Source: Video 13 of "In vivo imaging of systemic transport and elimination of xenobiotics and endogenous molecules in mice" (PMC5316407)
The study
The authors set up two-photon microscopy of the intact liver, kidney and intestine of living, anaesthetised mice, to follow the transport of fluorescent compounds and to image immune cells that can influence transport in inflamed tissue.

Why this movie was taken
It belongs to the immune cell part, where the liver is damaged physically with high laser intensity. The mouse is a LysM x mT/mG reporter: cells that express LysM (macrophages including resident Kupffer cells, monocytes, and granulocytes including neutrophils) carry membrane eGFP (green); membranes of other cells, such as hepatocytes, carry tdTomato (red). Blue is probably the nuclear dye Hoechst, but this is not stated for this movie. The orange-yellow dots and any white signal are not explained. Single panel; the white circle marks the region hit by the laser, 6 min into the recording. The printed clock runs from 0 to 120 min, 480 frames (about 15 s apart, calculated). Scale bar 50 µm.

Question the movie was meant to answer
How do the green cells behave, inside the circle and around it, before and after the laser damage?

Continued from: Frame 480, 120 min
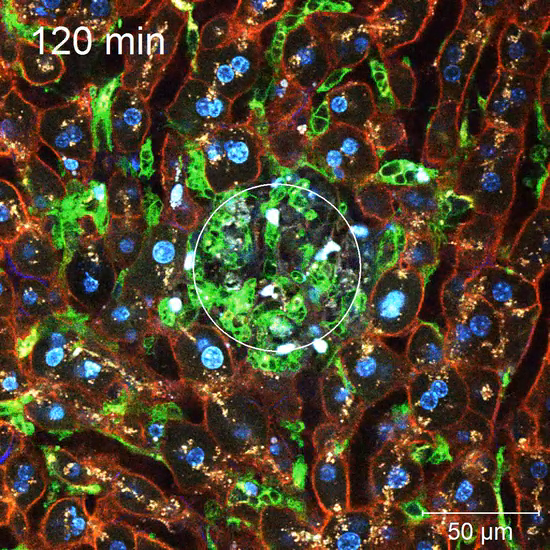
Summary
Liver hepatocytes exchange solutes with blood in the sinusoids, where resident macrophages and circulating leukocytes patrol. Before injury, LysM-eGFP cells were scattered along these vessels. The laser hit at 6 min; by 8 min the circled hepatocytes had lost most membrane tdTomato and granules, with distorted borders indicating death beyond bleaching. From about 10 min, eGFP cells approached along sinusoids at crawling speeds. They gathered at the edge by 19 min and entered by 23-30 min, when a band formed on one flank. It dispersed by 35 min and re-formed as a dense aggregate by 41 min. From 62 min cells increasingly occupied the core, and eGFP cover of the circle rose from 2% before injury to about 13% at 30 min, 33% at 70 min and nearly half at 85 min. It then stayed near 40-47% at comparable depths until 120 min while cells kept rearranging, although focus shifts limit density comparisons. The authors' caption calls the arrivals infiltrating neutrophils and their behaviour swarming; the attracting signals are not shown. Most bordering hepatocytes kept continuous membranes, but stained nuclear remains persisted, so clearance was unfinished.

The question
The movie answers this clearly for overall behaviour and partly for cell type and mechanism. Before damage (0-6 min), the circle held one elongated Kupffer-like cell and a few other eGFP cells, without clustering. Afterward, mobile cells approached through several sinusoids (10-36 min), entered dead tissue (from 23 min), accumulated in waves (28-85 min) and kept changing places to 120 min, with some filling dead tissue beyond the circle from about 90 min. Outside, eGFP cells lined vessels, crawled toward the wound or past it, and visited a dying hepatocyte. Large branched cells changed shape but mostly stayed put. The frames at 0, 30, 55 and 96 min show this best. LysM alone cannot separate neutrophils from monocytes, and engulfment is not shown.

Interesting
1. A hepatocyte beside the circle starts losing cytoplasmic signal right after the hit and falls to less than a third by 24 min; its nucleus then brightens abruptly at 26-28 min. eGFP cells visit it repeatedly from about 50 min, yet the nucleus persists at 120 min. Delayed death from the original hit is likely; what the visits do is uncertain. A membrane-impermeant death dye plus 3D tracking of labelled neutrophils could test both.

2. Several elongated eGFP bodies in sinusoids contain round compartments, and some hold position from 30 to 120 min. I called such rings leukocytes, but some could be vacuoles in Kupffer cells, so I may have overcounted recruits. My confidence is low; Ly6G and F4/80 labelling with z-stacks would decide.

3. The infiltrate follows dead hepatocytes rather than the circle: late in the movie eGFP cells fill about a third of the corpse beyond one border, and less beyond the opposite border, but stop near intact tdTomato membranes. Living hepatocytes may act as a barrier, or attractants may simply be confined. The pattern is fairly certain, the cause is not. Varying lesion shape and blocking formyl-peptide receptors could help separate these.

